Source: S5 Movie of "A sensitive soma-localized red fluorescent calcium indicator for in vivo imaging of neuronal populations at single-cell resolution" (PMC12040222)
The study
The authors re-engineer a red calcium indicator, FRCaMP, by inverting its topology (FRCaMPi), and fuse that to the ribosomal protein RPL10, intended to keep it in neuronal cell bodies (SomaFRCaMPi). They test both in cultured cells, zebrafish larvae and mice.

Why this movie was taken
It compares the two indicators under one-photon wide-field imaging. Each was expressed across the cortex from a neuronal (Syn) promoter by virus injected into newborn mice. Adults were imaged awake, head-fixed and resting on a treadmill, through a polymer cranial window with 565 nm LED light. Brighter grey means more indicator fluorescence, which rises with calcium. A green serotonin sensor was co-expressed; it does not appear to be shown. Four labelled panels: top row FRCaMPi, bottom row SomaFRCaMPi; left S1 (primary somatosensory cortex), right V1 (primary visual cortex). Each field is 1.06 × 1.06 mm, acquired at 10 Hz and labelled 2x speed; no clock is printed. Scale bars 250 µm.

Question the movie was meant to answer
What fluorescence activity can be seen in each region with each indicator, and does it differ between panels?

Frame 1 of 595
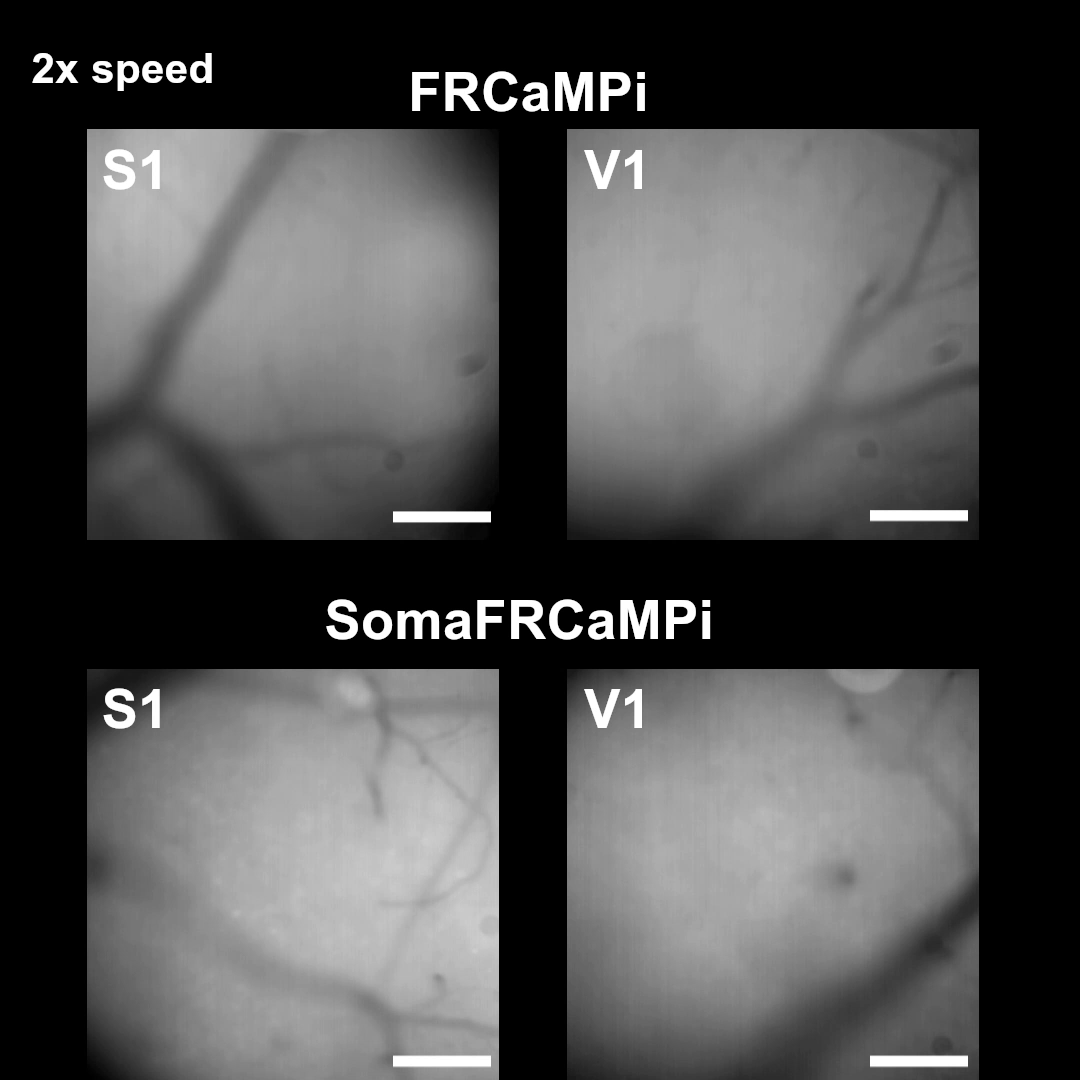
Neurons in the upper layers of awake mouse cortex are being read out through their calcium: when a cell fires, voltage-gated channels let calcium in, the indicator binds it and brightens, and the signal fades over the following fraction of a second to seconds as pumps and buffers clear the ion. Cortical tissue is mostly neuropil, a felt of dendrites and axons packed between cell bodies. An indicator that fills every process therefore reports the pooled activity of many cells, and one-photon light, which does not section optically, adds out-of-focus layers. Tethering the indicator to RPL10 should hold it with ribosomes, which are concentrated in the soma, so the movie tests whether single cells emerge from that pool.

At this moment all four fields show a resting-level glow, crossed by surface vessels that look dark because blood carries no indicator and haemoglobin absorbs the light. With FRCaMPi, S1 and V1 are nearly featureless between vessels, as expected if neuropil dominates. With SomaFRCaMPi, S1 already contains faint, cell-sized bright points, probably somata, while V1 shows only weak mottling. These are different fields with different vessels and perhaps focal depth, and one frame cannot separate active neurons from strongly expressing ones.

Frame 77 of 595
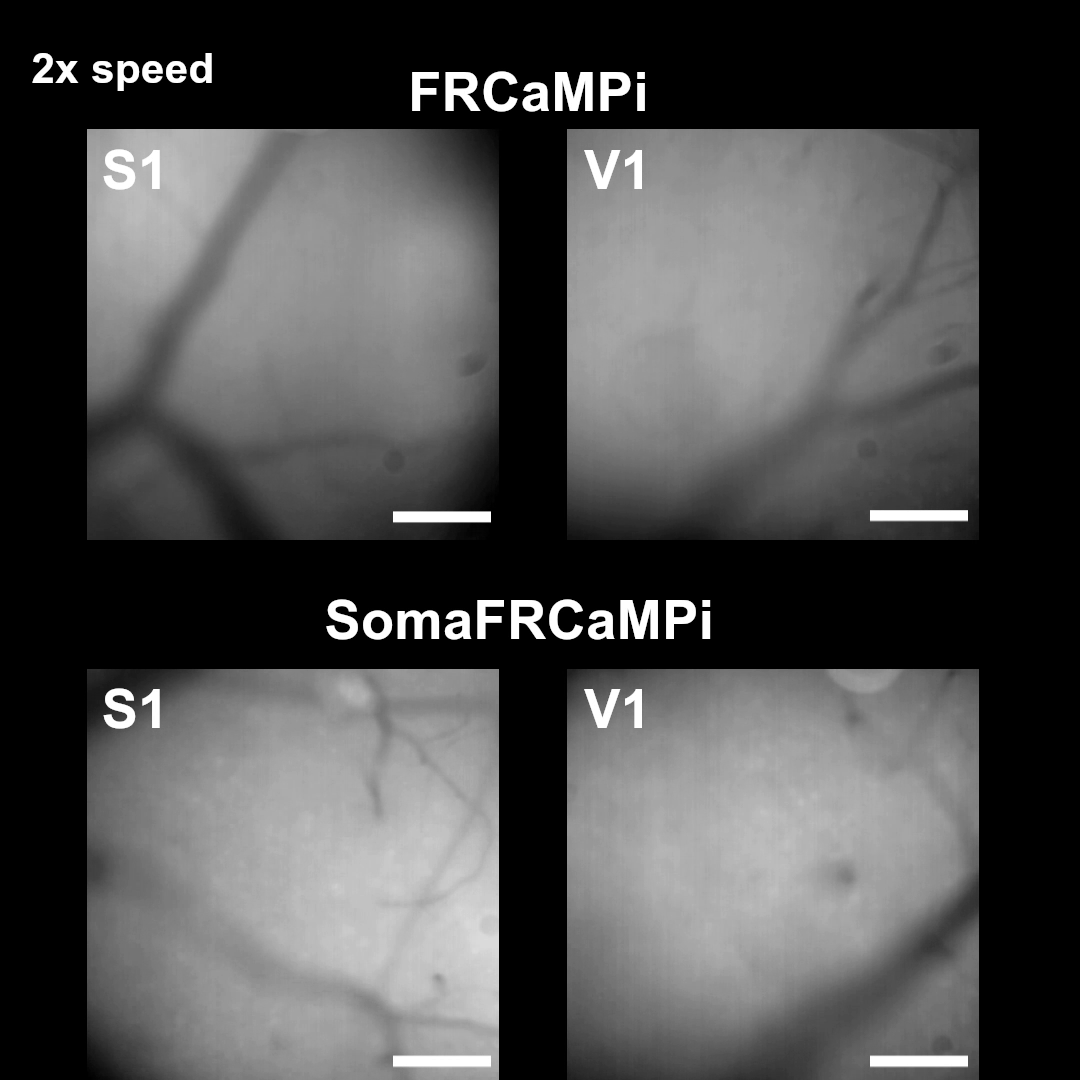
Neurons in the SomaFRCaMPi V1 field fire in a loosely synchronised bout and then quieten, most likely spontaneous network activity in the resting animal, since no stimulus is described. The field stays fairly quiet for about 3 s, with only a few faint cells showing in turn. Scattered cell-sized points then brighten, the set of bright cells partly changes as the bout peaks, and by now only a few faint ones remain. About one movie frame in three repeats the exposure before it, so with distinct exposures 0.1 s apart the bout lasts about 2 s, which suits calcium entry during spiking followed by clearance. Vessels keep their position and sharpness, so a focus shift is unlikely to explain the points.

A diffuse glow rises and falls with them, probably out-of-focus somata plus some residual neuropil signal. SomaFRCaMPi S1 shows its own cluster of cells at about the same stage, away from the branching vessels, though these fields are separate recordings. Neither FRCaMPi field resolves a cell, yet each brightens diffusely by about 15% for around half a second in the first 1.5 s. Pooled neuropil activity could do this, but so could blood volume or stray light.

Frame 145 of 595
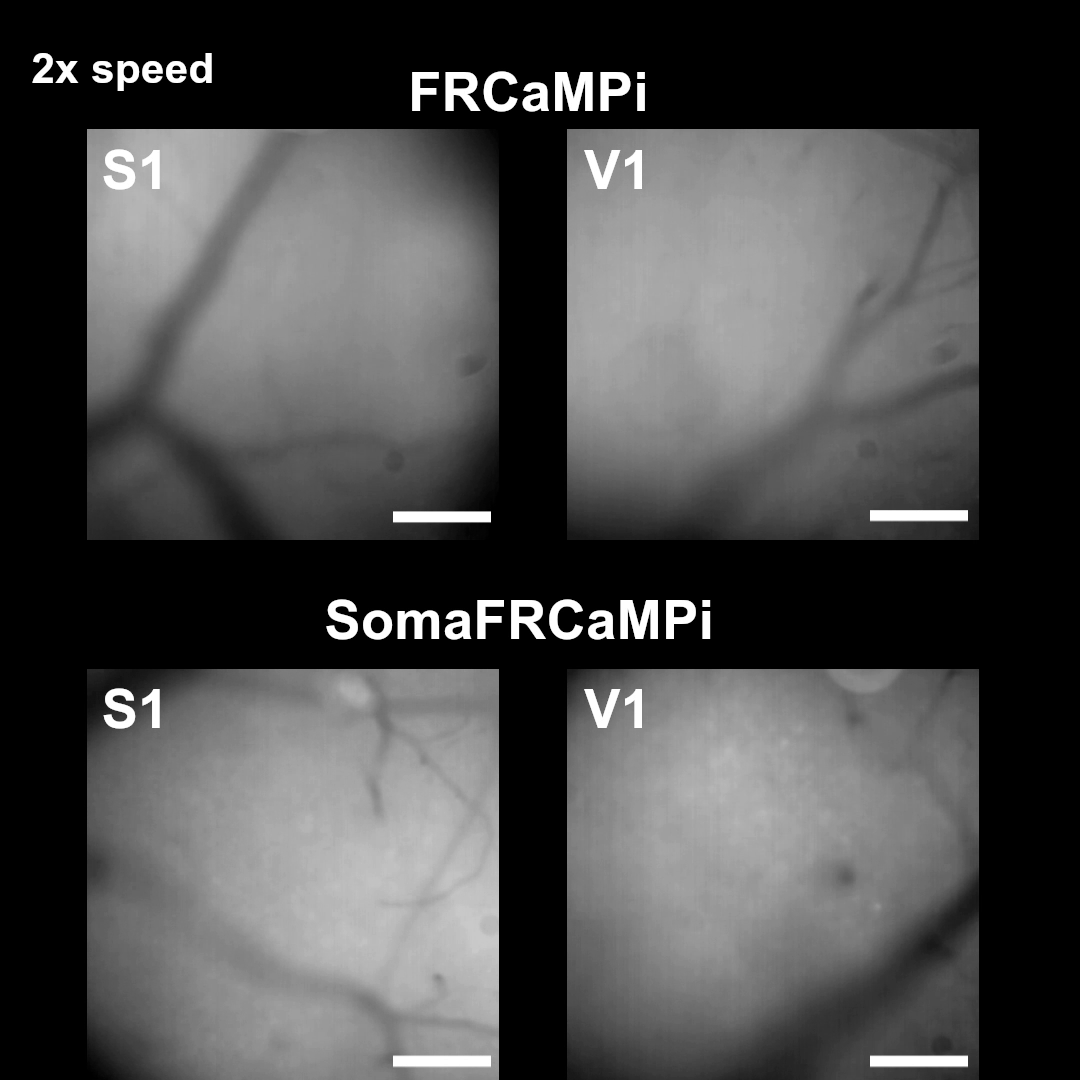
Neurons in the SomaFRCaMPi V1 field are active in repeated bouts, with several pooled rises within about 4.5 s (taking distinct exposures as 0.1 s apart). The field brightens diffusely with few distinct somata, dims within about 0.6 s, then brightens again with many somata standing out, so the later bout recruits more resolvable cells although its glow is no stronger.

The diffuse glow has now collapsed while several of those somata remain visible. Glow and somata therefore partly separate: the glow probably pools out-of-focus cells and residual neuropil, whereas the remaining points may still be firing or clearing calcium. As this bout ends, the background dips briefly below its earlier level. Activity-driven blood inflow could darken it, because haemoglobin absorbs 565 nm light, but so brief a dip is fast for a vascular change.

SomaFRCaMPi S1 is not silent. Early in the interval a local patch beyond the large vessel brightens with several cells standing out, then fades, well before the later V1 bout. FRCaMPi V1 swings diffusely by about 10% and S1 by somewhat less, with no cell resolved.

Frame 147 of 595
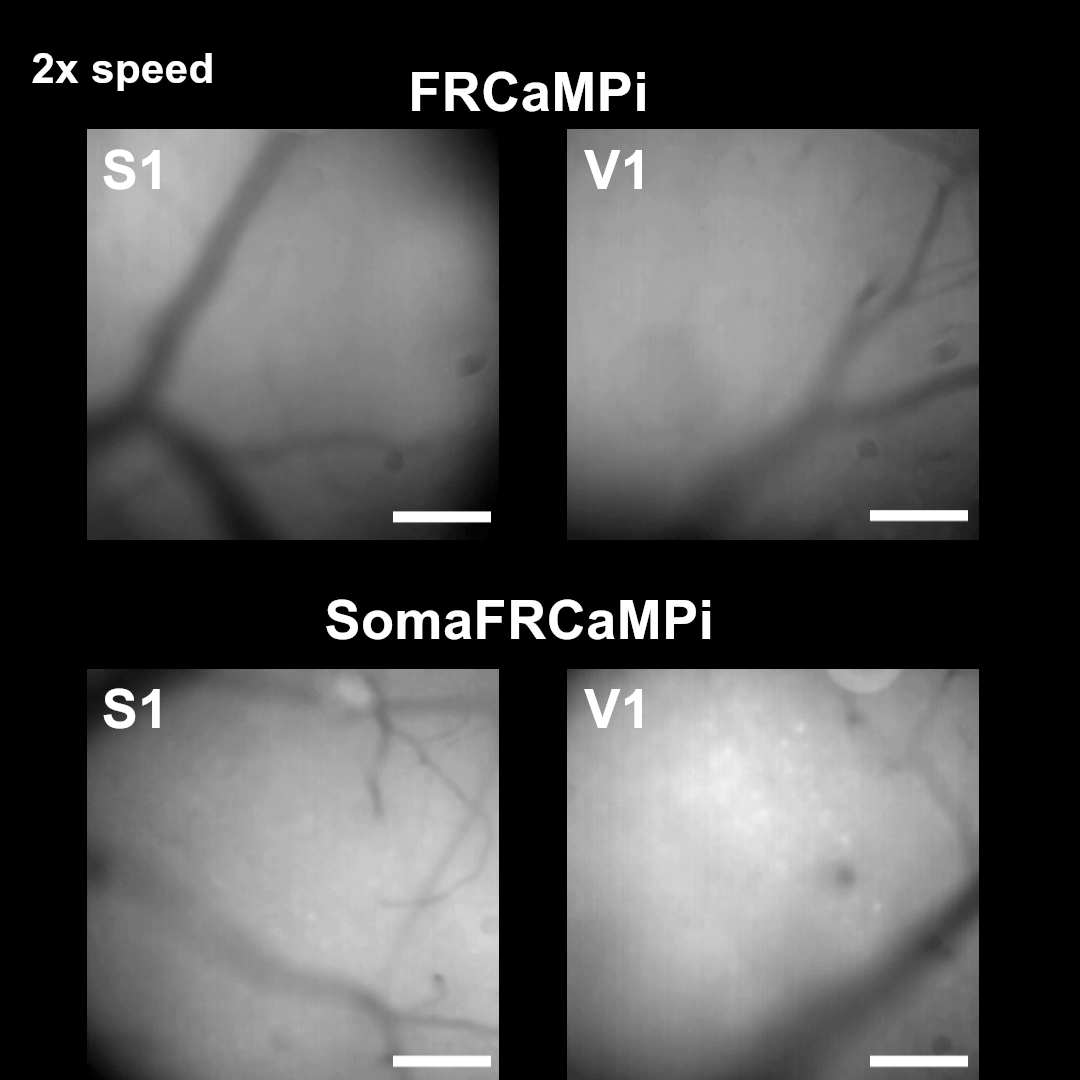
Neurons in the SomaFRCaMPi V1 field start another synchronised bout, brightening by about a third between two successive exposures (0.1 s). Near-simultaneous spiking probably drives this, because calcium entry can be that fast while clearance is slower.

Somata that were still visible after the last bout brighten further, and others join them, including a dense group in the upper middle of the field and a cell just above the dark spot. The network therefore re-engages some of the same cells while recruiting more. The diffuse glow returns with them and lightens even the large vessel, which has no indicator, so part of it must be light scattered or out of focus from surrounding tissue. A brighter lamp would also strengthen the outline of the pale disc at the edge of the field; that outline keeps its contrast, so lamp flicker is an unlikely cause.

SomaFRCaMPi S1 brightens diffusely by about 5%, with hardly any distinct cells. Neither FRCaMPi field brightens noticeably or resolves a cell.

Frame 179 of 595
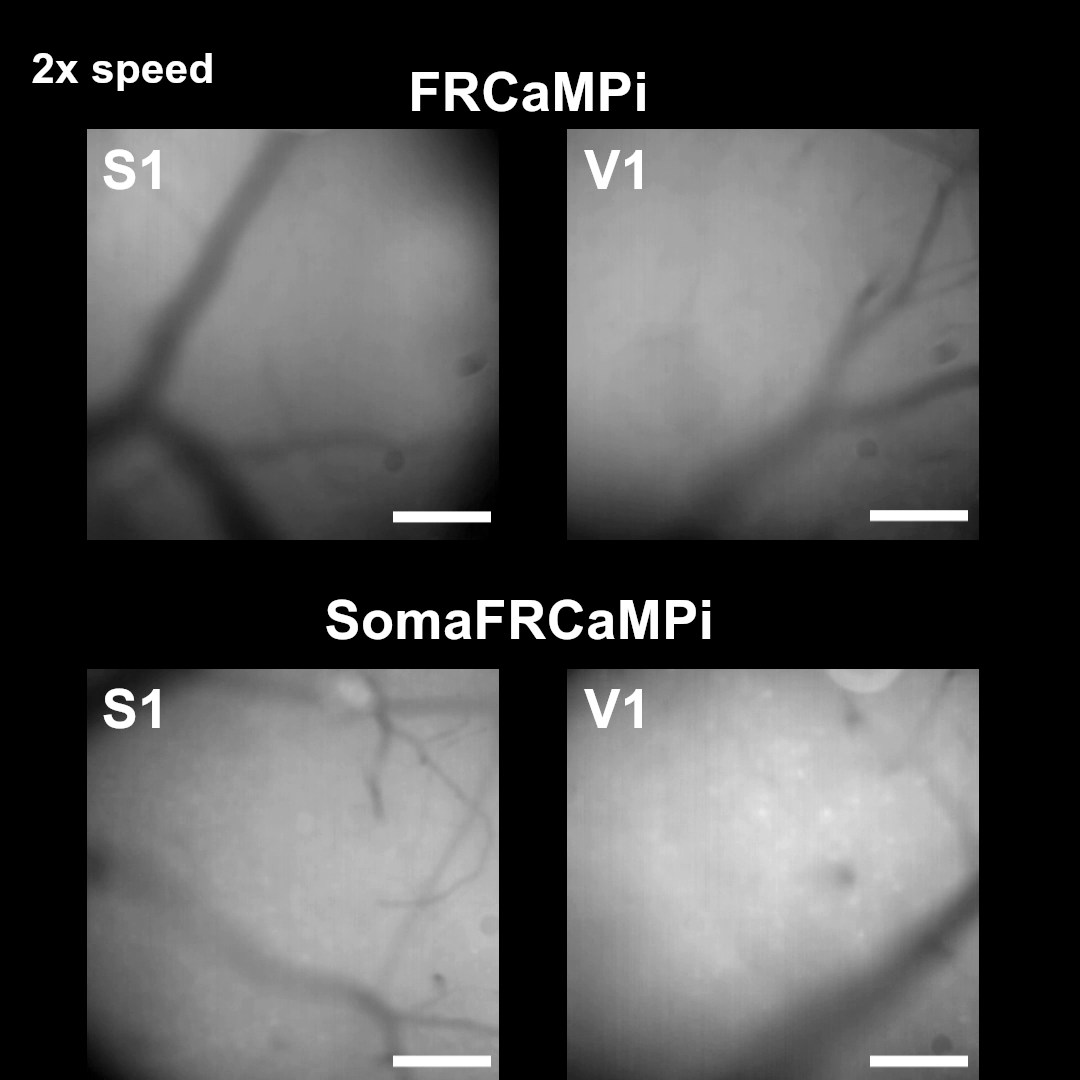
Neurons in the SomaFRCaMPi V1 field carry the bout to its strongest level so far, and activity appears to sweep across the tissue. The glow peaks about 0.4 s after the previous frame (taking distinct exposures as 0.1 s apart). The brightest region starts in the upper middle of the field, and over about 0.6 s its centre moves roughly 0.2-0.25 mm toward the large vessel as the first area dims. Recurrent or long-range input probably recruits neighbouring populations in turn; a lamp flicker would not move the peak. At the peak the display saturates over up to a quarter of the field, hiding many somata and making the path approximate.

The pooled glow then falls part-way within about 0.3 s and holds at a lower plateau for more than a second, so the population stays active. Cells act more independently against it: one soma beside the large vessel brightens and fades, while others in the middle and above the dark spot stand out later. More cells are resolvable just after the peak than at it. This turnover suggests fresh firing in different cells, not just slow clearance.

SomaFRCaMPi S1 shows a few faint cells without a comparable bout, and FRCaMPi shows only diffuse variation, with no cell resolved.

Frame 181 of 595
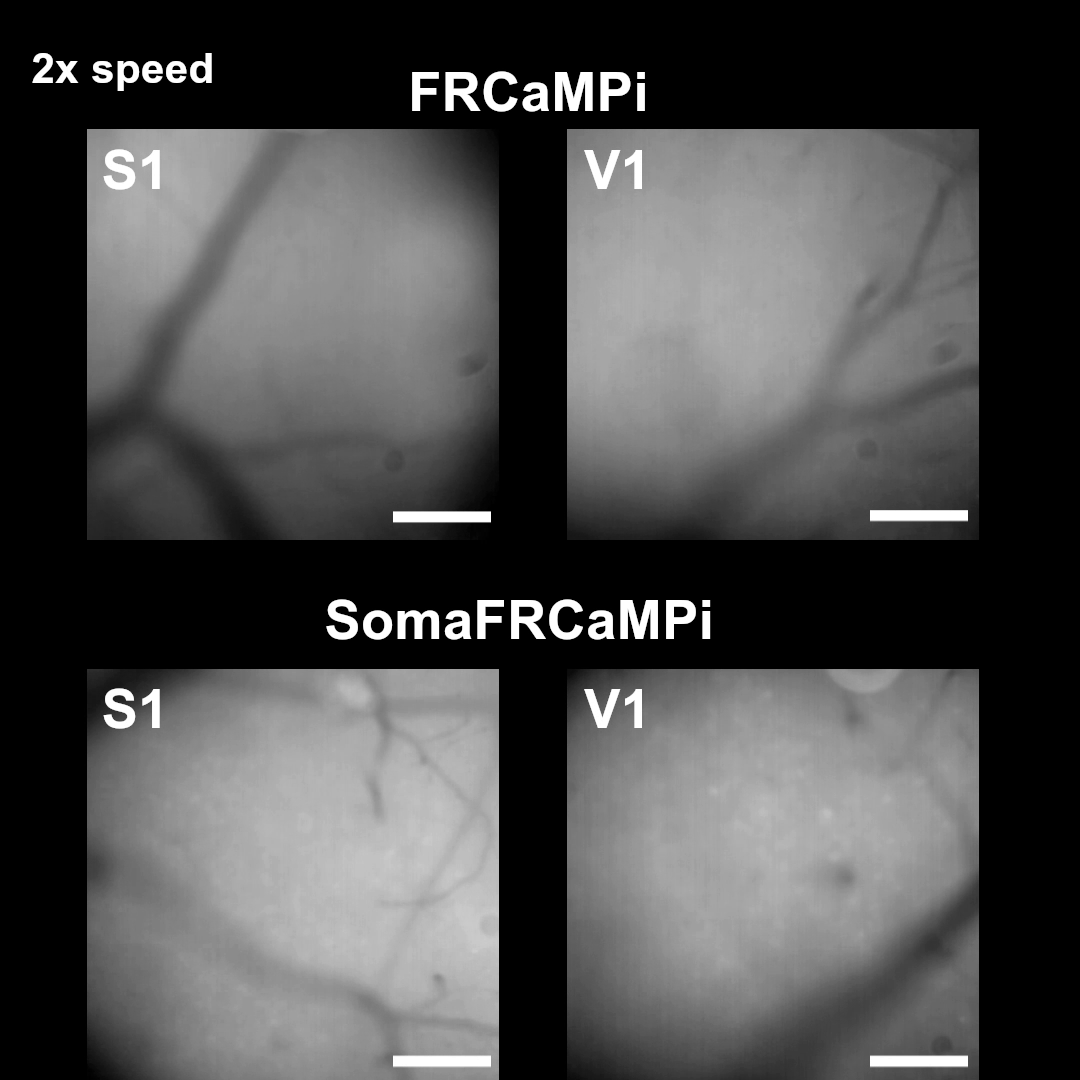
Neurons in the SomaFRCaMPi V1 field leave the bout together: the pooled glow drops sharply within about 0.2 s, and about half of the resolvable somata fade with it. Synchronous spiking has probably stopped, letting pumps and buffers clear calcium faster than new entry replaces it. Yet individual somata in these fields typically take about 0.4 s to lose half of their signal, so the glow falls faster than somatic calcium usually does. Fast neuropil signal, stray light or blood absorption may deepen the drop, but none of these alone would explain differences between neighbouring cells.

Those differences persist. The soma above the dark spot remains the clearest point, while the bright one in the middle of the field nearly merges into the background. The persistent cell may have fired more or later, or may clear calcium more slowly; two-tenths of a second cannot tell these apart.

SomaFRCaMPi S1 brightens slightly and diffusely, without newly distinct cells. Neither FRCaMPi field shows a comparable change or a resolved soma.

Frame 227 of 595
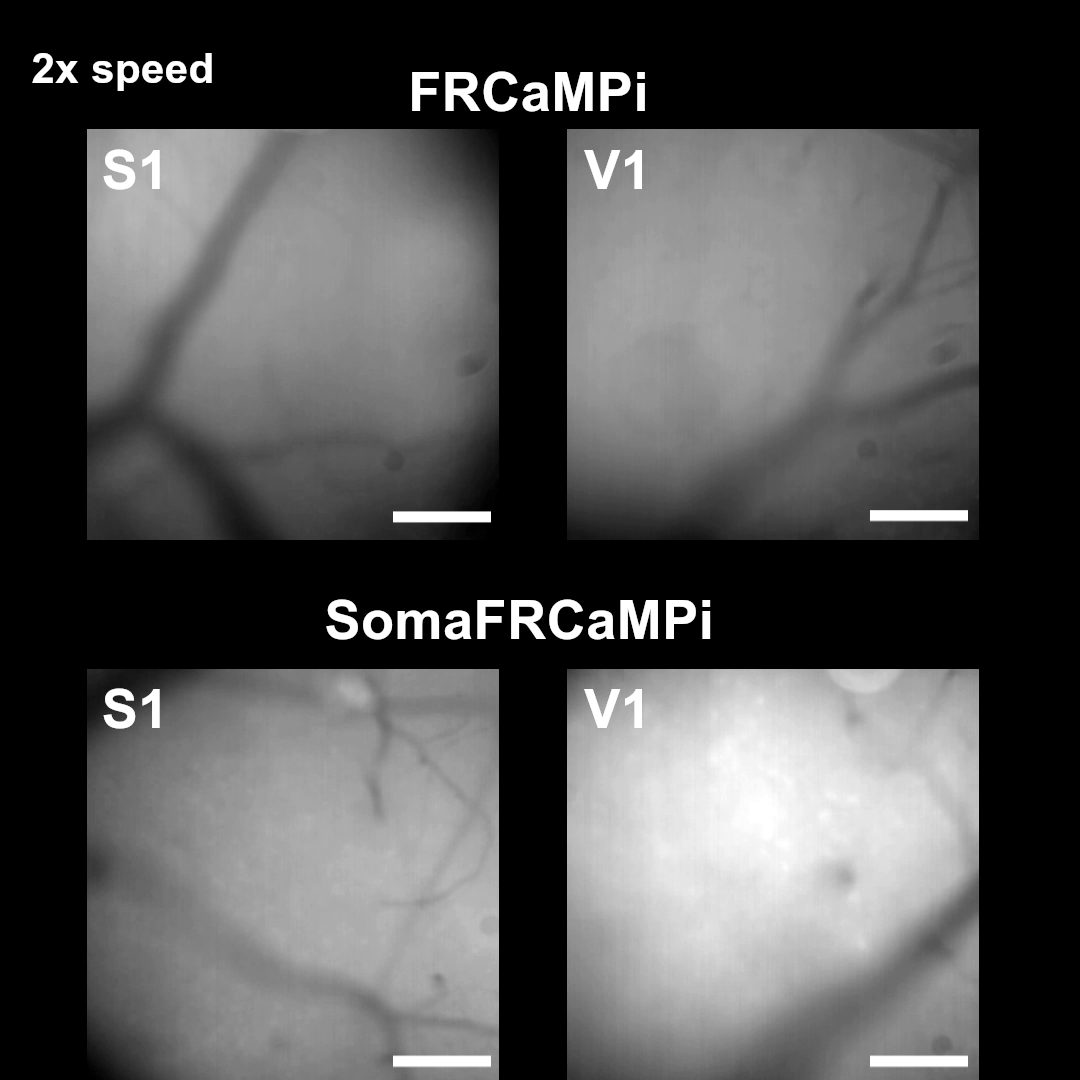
Neurons in the SomaFRCaMPi V1 field return to strong synchronised activity after about 2.5 s of weaker, more local firing (taking distinct exposures as 0.1 s apart). A small cluster in the middle first brightens briefly and fades. A modest diffuse rise follows with few distinct cells. Within the last 0.7 s the pooled glow surges, probably because recurrent or long-range input recruits many neurons almost together and calcium entry outpaces clearance.

The glow is strongest in the middle of the field, near where the previous large bout peaked early, so this local population may be readily recruited. It nearly saturates the display there, while individual somata remain distinct above the dark spot and beside the large vessel. Soma targeting therefore reveals cells but does not remove the pooled background when much of the tissue is active.

SomaFRCaMPi S1 has its own brief event at the start: the tissue brightens by several per cent and a group of cells on the side away from the branching vessels stands out for about 0.4 s, then fades. It ends dimmer. FRCaMPi V1 swings diffusely by more than 10% and ends low, from changing pooled calcium or blood absorption; neither FRCaMPi field resolves a soma.

